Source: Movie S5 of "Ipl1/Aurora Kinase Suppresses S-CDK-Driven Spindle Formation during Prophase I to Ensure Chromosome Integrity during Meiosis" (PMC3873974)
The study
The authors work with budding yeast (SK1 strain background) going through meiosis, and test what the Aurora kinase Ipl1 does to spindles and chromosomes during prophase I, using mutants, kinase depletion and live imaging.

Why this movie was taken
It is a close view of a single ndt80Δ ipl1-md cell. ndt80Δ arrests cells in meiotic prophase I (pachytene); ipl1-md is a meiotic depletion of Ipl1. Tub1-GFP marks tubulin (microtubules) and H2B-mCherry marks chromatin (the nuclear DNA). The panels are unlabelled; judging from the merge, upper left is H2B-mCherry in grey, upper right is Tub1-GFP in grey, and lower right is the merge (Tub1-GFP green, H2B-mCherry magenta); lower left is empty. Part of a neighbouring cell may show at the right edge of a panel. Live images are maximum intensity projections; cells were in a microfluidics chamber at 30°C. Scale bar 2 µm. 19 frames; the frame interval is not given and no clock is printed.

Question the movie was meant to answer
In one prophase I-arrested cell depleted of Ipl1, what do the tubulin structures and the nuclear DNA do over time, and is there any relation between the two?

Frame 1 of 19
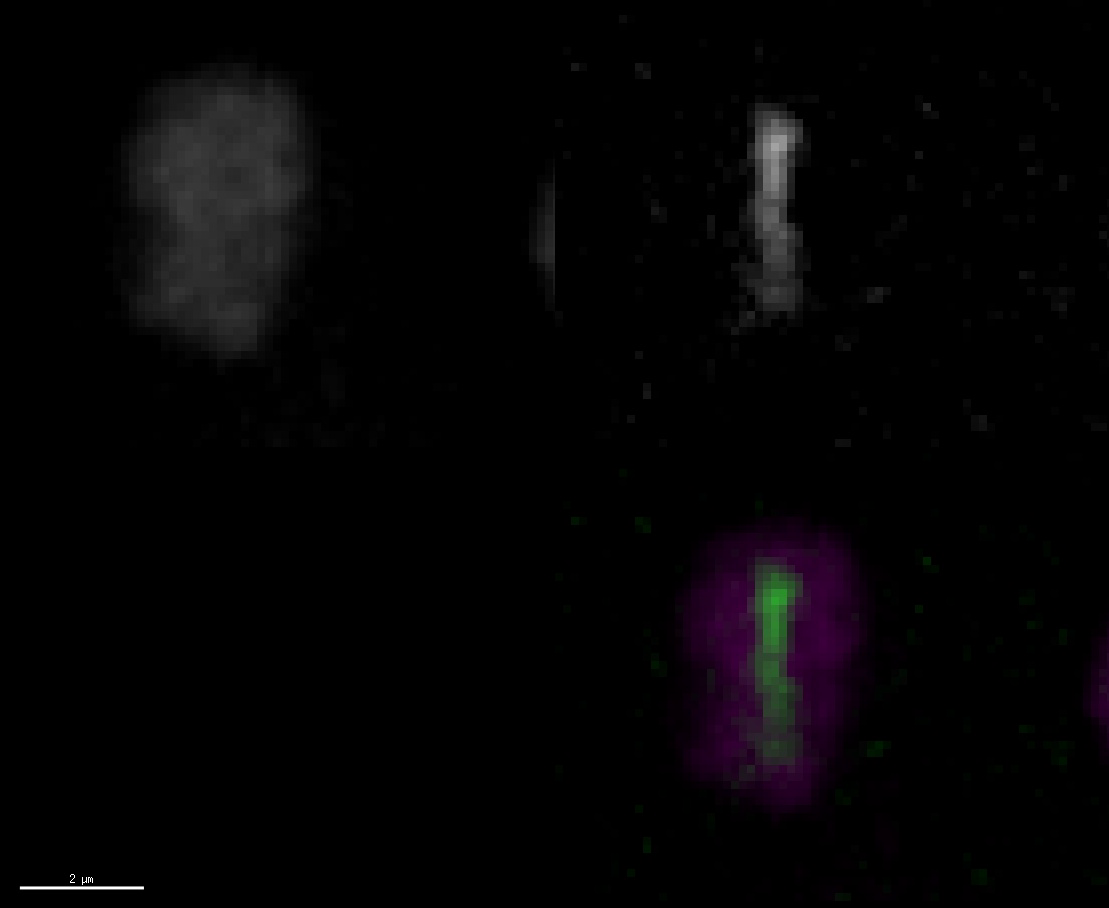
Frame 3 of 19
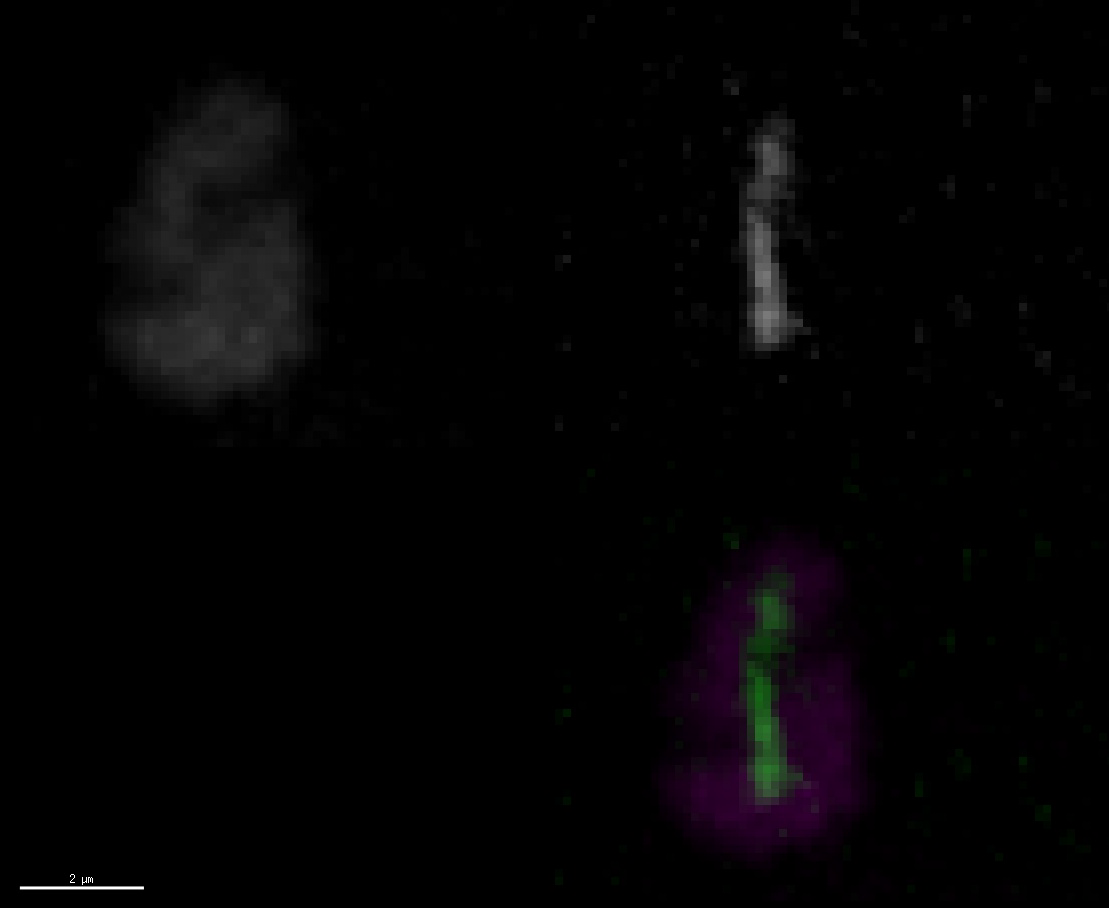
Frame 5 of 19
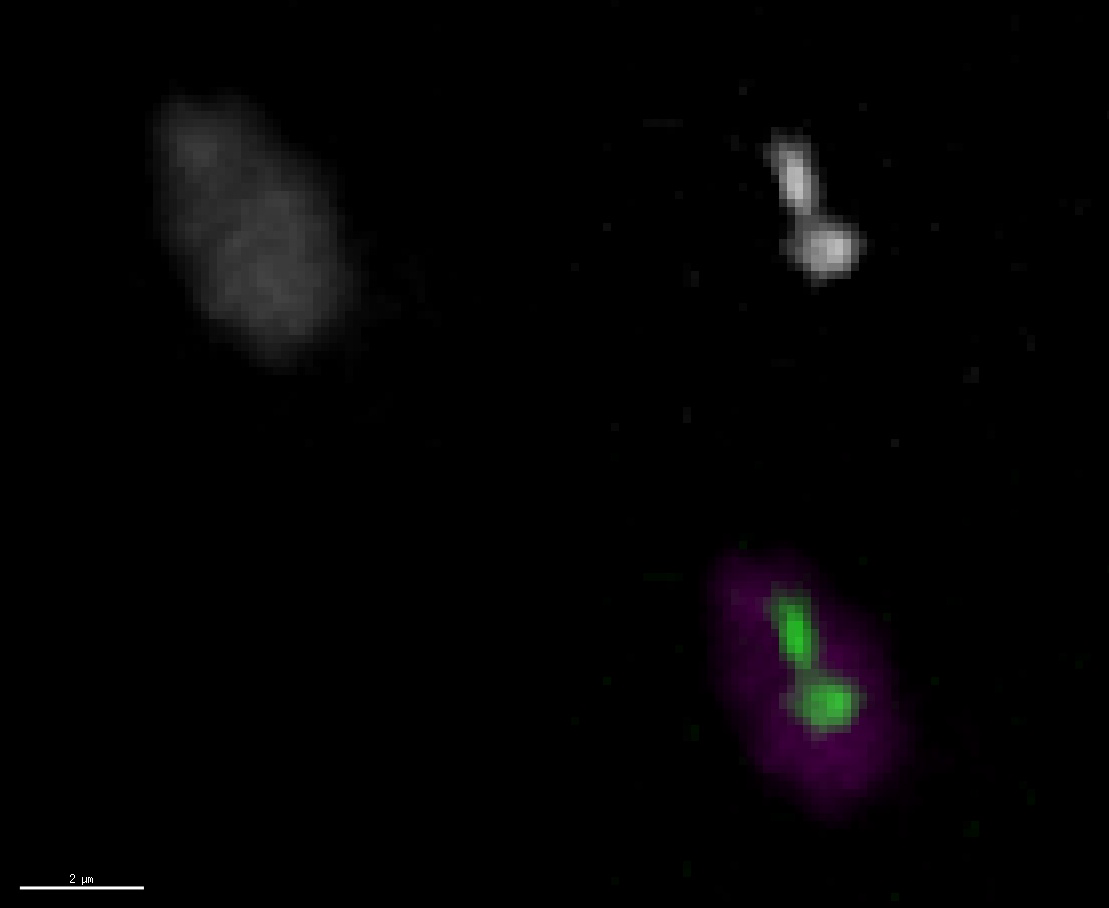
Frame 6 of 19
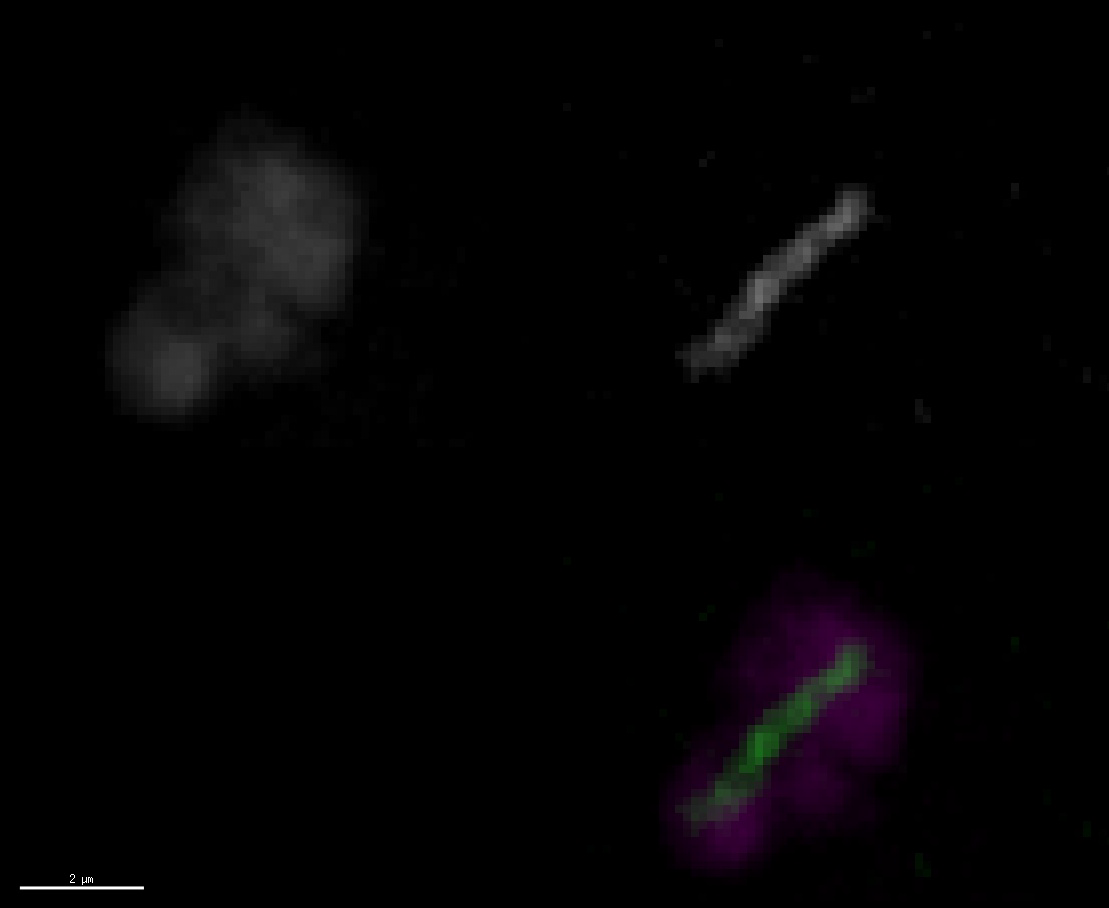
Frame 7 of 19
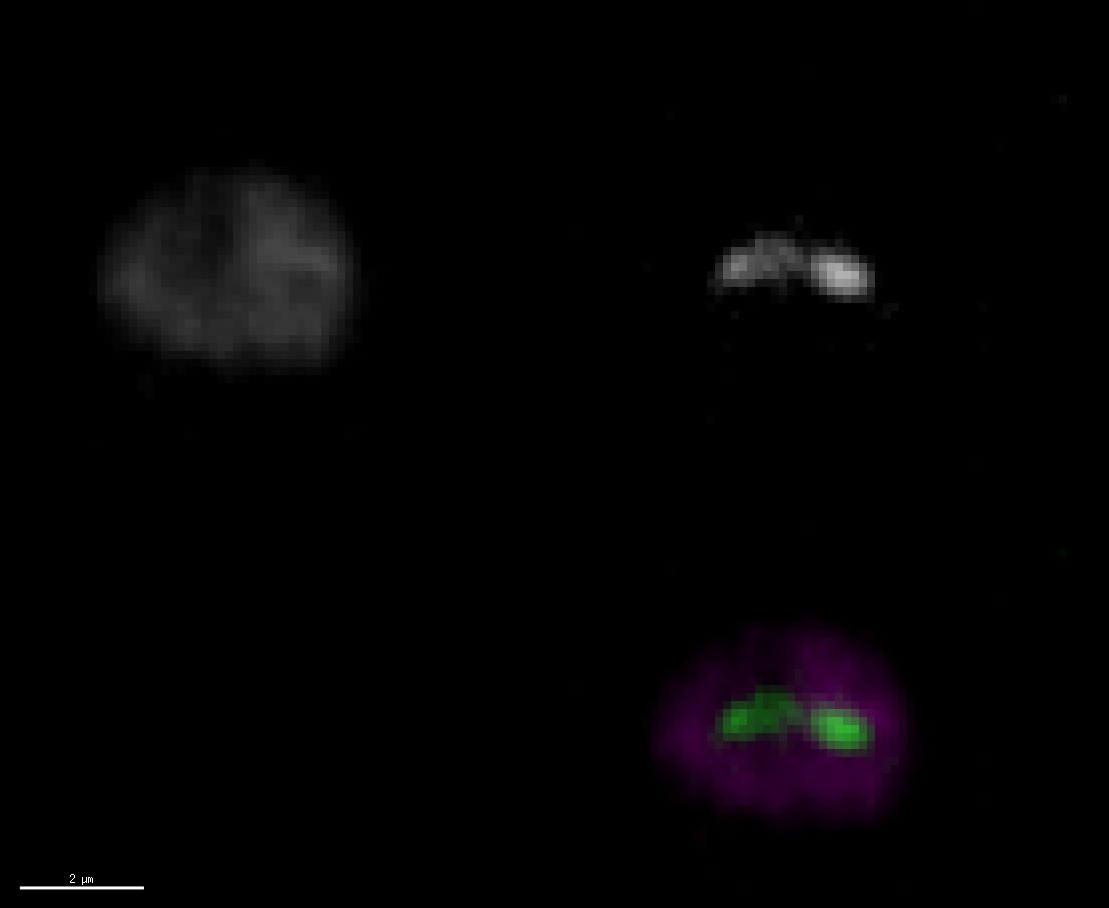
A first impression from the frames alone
Chromatin stretches and recoils with the array, suggesting force on still-paired chromosomes. Frames: H2B-mCherry elongates or forms lobes with long arrays (6, 9, 14, 18) and rounds up after most collapses. At frame 19 the narrow dimension widens as the long one shrinks, as an elastic recoil would. Inference: microtubules strain the nucleus or attached chromosomes during prophase, when homologues are normally synapsed, and repeated strain could threaten chromosome integrity. Shared tilt explains part of the match.

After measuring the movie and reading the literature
Chromosome mass lengthens and shortens with the spindle
In a yeast cell stalled in early meiosis without the Aurora kinase, the DNA mass looks longer whenever the premature spindle looks longer, a coupling the authors already reported as a sign that the spindle exerts force.

No movie here removes microtubules or kinetochores or marks synapsis in the filmed cell, so cause and consequence are untested. The recoil test that could be run came out against the first reader: if chromatin sprang back at constant volume, it should widen whenever the array collapses. It shortens in 6 of 6 collapses in this movie but clearly widens in only 1, the frame 18-19 step the reader chose; in the ndt80Δ ipl1-md field, 29 of 36 collapses shorten chromatin and 18 of 36 widen it.

The coupling itself is real in this one cell. Over 19 frames projected array length and chromatin length correlate at 0.82, for levels and for changes. Their axes agree to a median of 6° although the array turns about 43° between frames. Lobes accompany long arrays.

Much of this could be projection. A rigid body that merely tilts fits chromatin length as well as stretching does, projected area grows with length, and the array lengths fit a fixed rod at random angles. One tumbling cell in maximum projection cannot give the amplitude of stretch.

Other movies favour real deformation. In the field movie, 17 of 19 spindle-bearing tracks correlate positively (median 0.42). The spindle-free ndt80Δ control is not zero: 25 of 32 tracks are positive, with a median of only 0.11, matching depleted tracks without long spindles (13 of 17, 0.11). Spindle-bearing tracks exceed both (p=0.003 and 0.008). Width narrows only weakly in those tracks and area rises in 15 of 19, so tilt remains possible for lengths there. In the single dmc1Δ cell, chromatin is deeply indented along the array in 7 of 8 long-array frames and 0 of 7 short-array frames with valid profiles, and sometimes separates. Tilt of a rigid smooth body does not do that.

The best account, at about 75%, is a premature spindle that deforms the nucleus, with tilt exaggerating the amplitude. Actin-led prophase movements also elongate nuclei with recoil; they may set the control's irregular shapes but do not explain the stronger coupling with spindles. A long nucleus merely permitting a long spindle is not excluded.

The paper already states this for this very cell: elongation and collapse coordinated with attempts at nuclear separation and relapse, suggesting force generation, and nuclear deformation in its introduction. Fig. 3C prints the cell at 10-minute steps. What is left as new is a measurement and a caution. The added idea of paired chromosomes as an endangered elastic load is not tested here, and the source itself raises unresolved joint molecules as a cause of collapse. Interest is low.

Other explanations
1. Tilt alone (about 15%). For: R² equal to stretch, no widening on collapse, area rising with length in S5 and 15 of 19 S4 tracks, axis nearly randomised between frames. Against: solidity changes in S5 and S4, broken or bent arrays in frames 5, 18, 19 of S5, indented or split chromatin in S8.
2. Actin/telomere-led prophase movements deform the nucleus and the array lies along its long axis (about 8% as main cause). For: spindle-free S3 nuclei are irregular (aspect ratio median 1.27, 90th percentile 1.56); PMC8656277 reports actin-driven elongation and recoil. Against: coupling is stronger in spindle-bearing tracks than in S3 or in spindle-poor S4 tracks. Reverse direction, a long nucleus allowing a long spindle, is not excluded.
3. Segmentation or display artefact (about 2%). The weak positive rho in S3 may be focus or threshold covariance, and sets the floor. Against: S4 spindle tracks exceed that floor.

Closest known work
PMC3873974 (opened): the source; same cell, observation and force inference. Left as new: only the quantification, the tilt caveat and the failed widening test.
PMC3525924 (opened in passages): premature microtubule-kinetochore interaction in prophase I makes meiosis I mitosis-like; tests early cyclins in ndt80 arrest. Same idea of harm from early spindles; cause and readout differ.
PMC8656277 (opened in passages): nuclear elongation and recoil in yeast meiotic prophase, but actin/telomere-driven, over seconds, and without a premature spindle.
Kim et al. (source ref 24): not found by search and not opened; known only as cited in checks.

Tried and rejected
Elastic recoil with widening: tested, not supported (1 of 6 in S5, 18 of 36 in S4). Tilt as sole cause: not excluded by S5 or S4 lengths; disfavoured by shape changes and S8 separation. My first draft called the control essentially uncoupled; it is weakly positive (25 of 32 tracks, Wilcoxon p=0.0005), so I narrowed that. Across S4 cells, width and area also rise with array length (rho 0.47, 0.61), so between-cell comparisons are confounded by nuclear size; I rely on within-cell tracks. Array brightness: not decisive. Failed scripts: checks (rerun as 26, 27, 38). S8 profile gave invalid values in frames 4, 7, 8, 15 (dropped), and the a check mask misses a lobe in frame 5. S4/S3 tracking is nearest-neighbour.

